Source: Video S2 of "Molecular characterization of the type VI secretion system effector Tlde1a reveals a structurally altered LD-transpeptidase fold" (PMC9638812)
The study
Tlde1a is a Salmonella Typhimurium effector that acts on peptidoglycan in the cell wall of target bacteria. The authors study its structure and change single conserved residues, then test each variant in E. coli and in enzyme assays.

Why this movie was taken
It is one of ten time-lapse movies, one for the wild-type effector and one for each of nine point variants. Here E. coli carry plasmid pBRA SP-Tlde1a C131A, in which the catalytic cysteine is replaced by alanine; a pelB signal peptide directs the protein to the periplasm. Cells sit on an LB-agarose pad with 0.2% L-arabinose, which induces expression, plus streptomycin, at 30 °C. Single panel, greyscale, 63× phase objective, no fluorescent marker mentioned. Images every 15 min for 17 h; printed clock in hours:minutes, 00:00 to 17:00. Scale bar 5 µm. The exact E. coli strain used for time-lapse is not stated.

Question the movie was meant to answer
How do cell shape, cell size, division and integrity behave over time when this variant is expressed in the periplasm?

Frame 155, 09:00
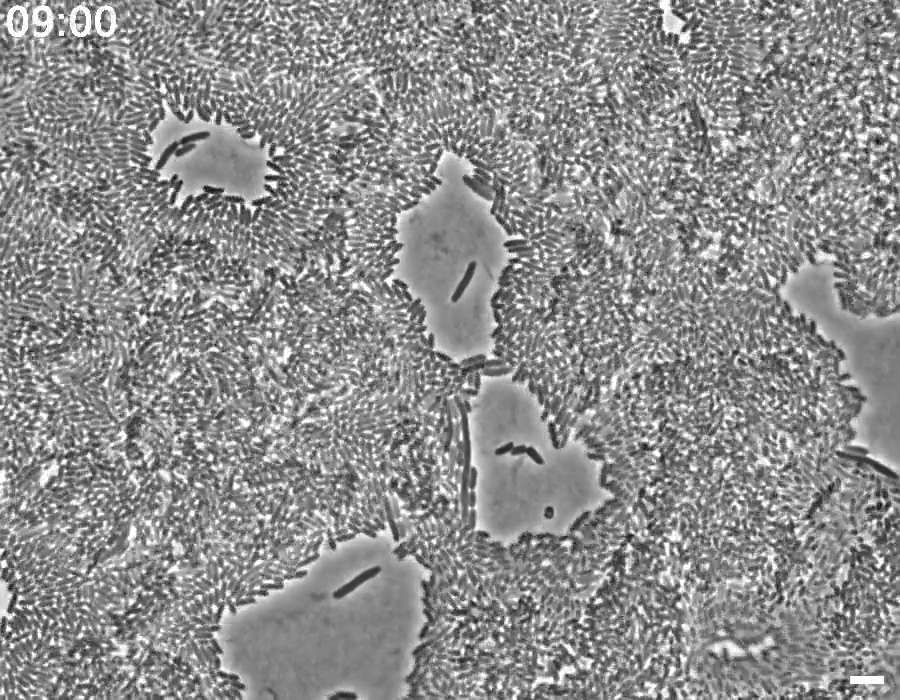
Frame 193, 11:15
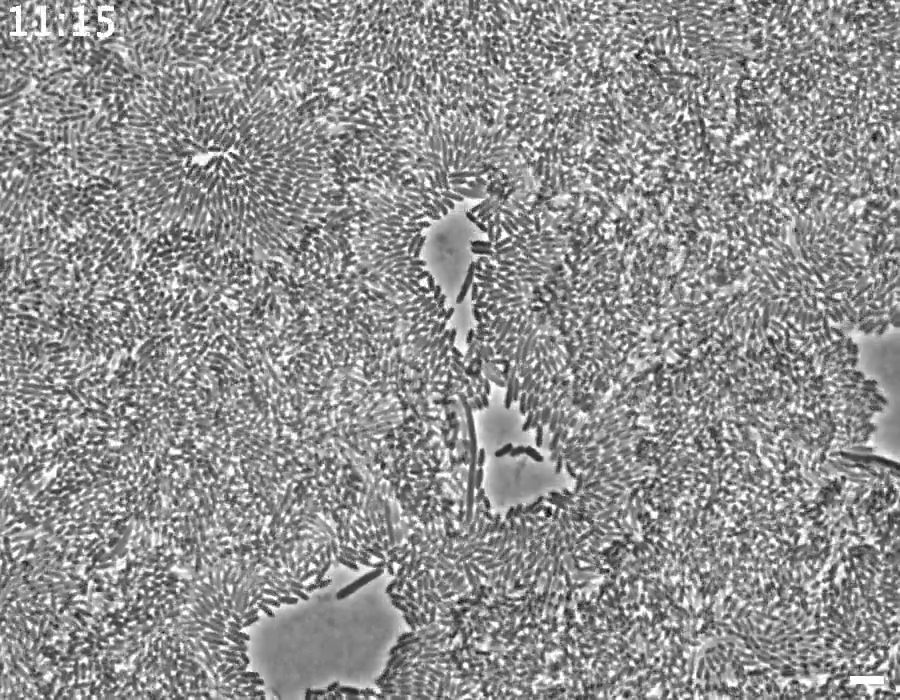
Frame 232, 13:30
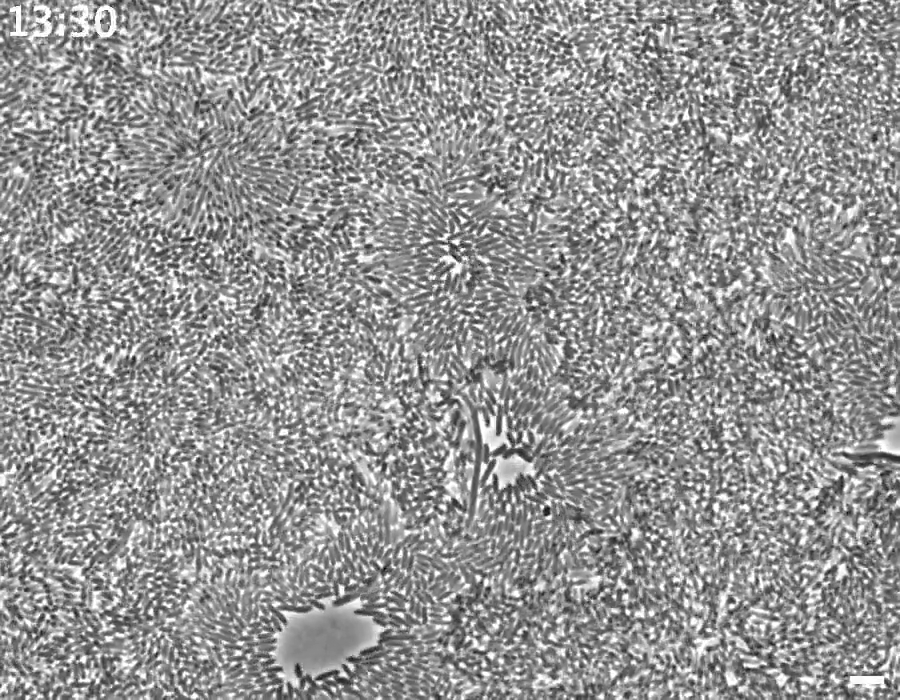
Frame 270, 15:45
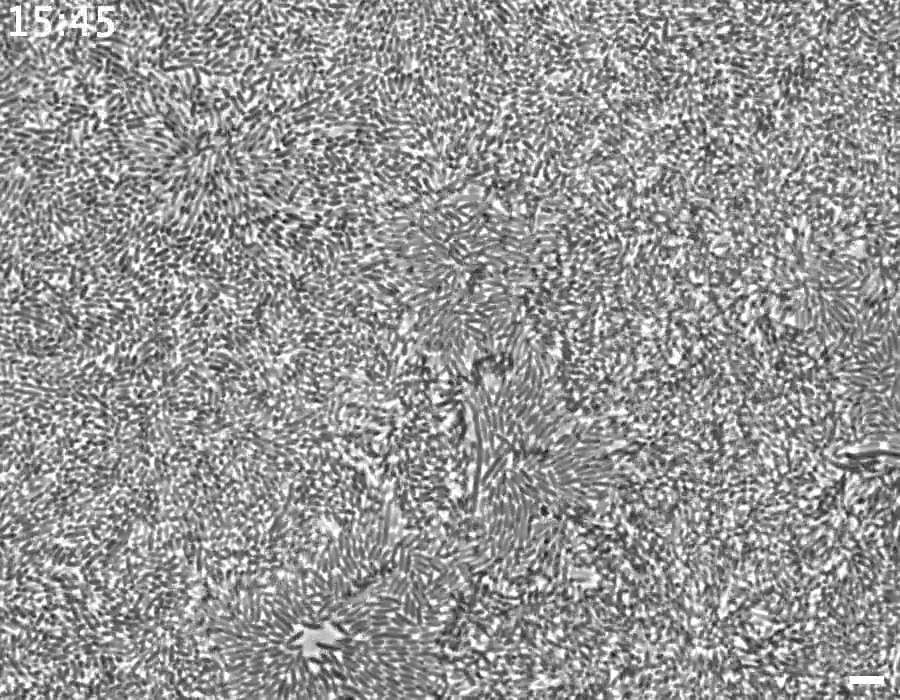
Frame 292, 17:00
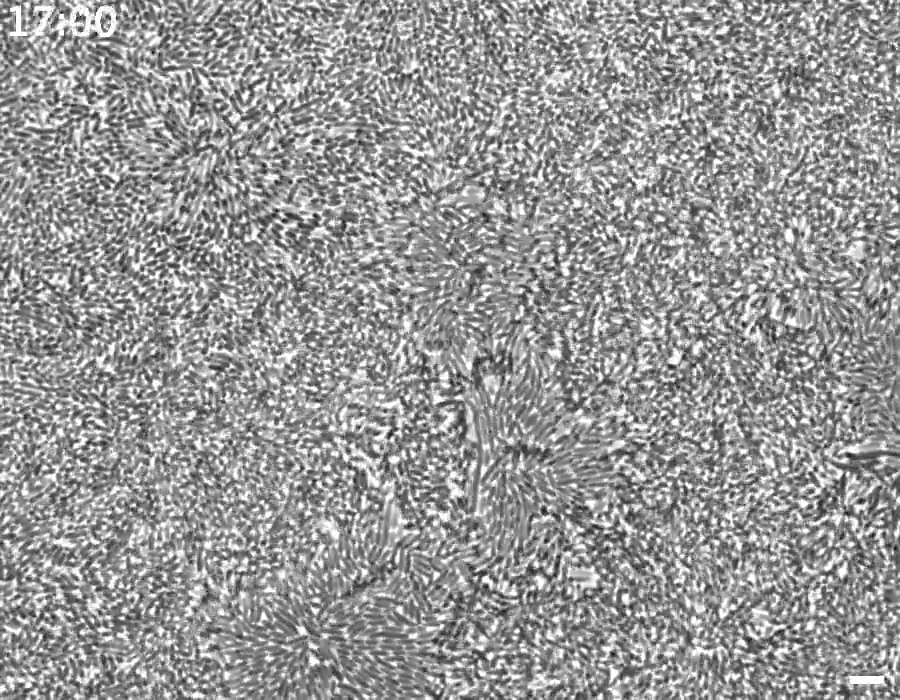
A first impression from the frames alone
Closing holes leave radial rosettes that outlast closure by hours. Seen: wide rings of inward-pointing rods form around each shrinking hole and remain after sealing. The upper-left one is visible from before closure at about 12:00 through 17:00, with order declining late. Inference: converging flow aligns the rods and crowding then freezes them, so the confluent lawn keeps an orientational record of where empty space once was. Each centre resembles an aster defect in an active nematic, and four in one field make chance unlikely.

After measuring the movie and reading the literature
Radial bacterial rosettes mark where gaps closed
As a spreading sheet of rod-shaped bacteria filled its last empty gaps, cells around some gaps came to point at the gap's centre, and at two of five gaps with enough follow-up the pattern was still clear at the end of the movie, 2.5 and 5 hours after sealing.

As the E. coli lawn in Video S2 becomes confluent, a few gaps stay open for hours and then close. The first reader saw rods pointing at the centre of each former gap for hours afterwards. The pixels support this for some gaps. Six closed gaps were scored; five had at least two hours of follow-up. In two of those five, upper-left and central, radial order stayed above all 133 comparison centres to the end, about 5 h and 2.5 h after sealing (0.38 and 0.39 at 17 h; highest comparison 0.18). The upper-central rosette was lost after about 2 h, the bottom-right was intermittent, and the top-right could not be tested fairly. The lower gap ended highest (0.48) but sealed only an hour before the end. Only the upper-left site is a robust +1 defect, so 'four asters' is too strong.

Two tests limit the interpretation. Orientation is not remembered specially at rosettes: any well-ordered patch persists. Upper-left memory was 0.76, the most ordered fifth of 177 windows averaged 0.63 with a maximum of 0.74, and the other sites fell within the comparison range. And the slowdown is general: motion fell from 0.89 to 0.12 pixels per 15 min by 12.5 h across the field, so sealing does not trigger it. Crowding and nutrient loss cannot be separated.

The flow part fares better. Cells near the upper-left gap moved inward from 6 h, before order rose from about 9 h. Integrating the measured motion gives the axis along which random rods should be stretched. Measured orientation followed it (0.33, 0.31, 0.26 at 11, 13 and 17 h) against zero for shifted maps. But the prediction is half of the upper-left order, overshoots the upper-central site, and agreement is weak for strongly stretched places far from gaps. Causation is inferred; nothing was perturbed.

In W90A, two of four closures exceeded the 95th percentile and one the 99th. G130Q showed no lasting rosette in blurred images. R99A gaps stayed open; toxic variants formed no lawn.

The source paper uses the movies for cell length and integrity at 4.5 h; Figure 5 and the passages read do not address orientation. The main phenomenon is known: Basaran et al. (PMC8963879) reported radial asters in E. coli and B. subtilis during inward growth, with a flow-alignment theory, and simulated lanes that buckle after closure. What remains is a modest experimental follow-up: asters at two of five gaps outlived closure by hours in a nearly arrested lawn.

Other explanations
1. Chance patches in a microdomain lawn: under 2% for UL and L, about 5% for C, about 30% for UC, about 25% for BR. Basis: ranks against 133 null centres. 
2. Edge anchoring, rods already normal to the gap edge before flow: about 5%. Against: edge-normal alignment is -0.05 to +0.05 at 30-60 px from edges at 6-8 h, then +0.1 to +0.2 at 10-12 h. The first 30 px read negative, either true tangential rods or bias from the bright edge; not separable.
3. Imaging or compression artefact: about 2%. Single rods are resolved in the UL rosette.
4. Aster from growth torque, packing or internal nematic activity as well as passive flow stretching: as a contributor about 50%, since passive stretching predicts only half of UL's order; as sole cause about 8%.
5. C131A-specific effect: about 10%. W90A gives one gap above p99 and one above p95, which is weak support against it.

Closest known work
PMC8963879 (Basaran et al., eLife 2022; opened). Same: gaps enclosed by merging non-motile E. coli (BAK 55, DH5alpha parent) and B. subtilis colonies on agarose; inward flow; same radial order parameter; asters described as +1 defects; flow alignment by simulation and theory. Differs: the experimental movies described last 100-120 min with a snapshot immediately before hole closure; the post-closure statement found is from simulation (radial lanes buckle after complete invasion of the centre). I found no hours-long experimental follow-up in the passages read; not every figure, video or supplement was viewed. 
Left as new: only the follow-up after closure, 2 of 5 gaps. 
PMC6180060 (abstract only): outward-growing E. coli colony with +/-1/2 defects and tangential edges, the contrasting geometry. 
PMC9653230 and PMC5493932 (abstracts only): alignment of growing rods in channels or slits; no closing hole.

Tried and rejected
My first comparison of UL director memory (0.75) with two control regions (0.42-0.45) was unfair: the controls were less ordered. Against 177 windows most of the contrast shrinks. Automatic closure detection split gaps into fragments, missed UC, C and L through the defocused 14:00 frame, and was truncated; in the main movie many small early closures it found had R within the null (for example 0.13 and 0.07), and most S9 fragments did too. A rerun returned nothing, so sites in other movies were picked by hand. Edge alignment in the first 30 px is biased by the bright edge. Image correlation alone cannot test freezing because focus changes late. No rod simulation, and no fit of ring width to hole size.

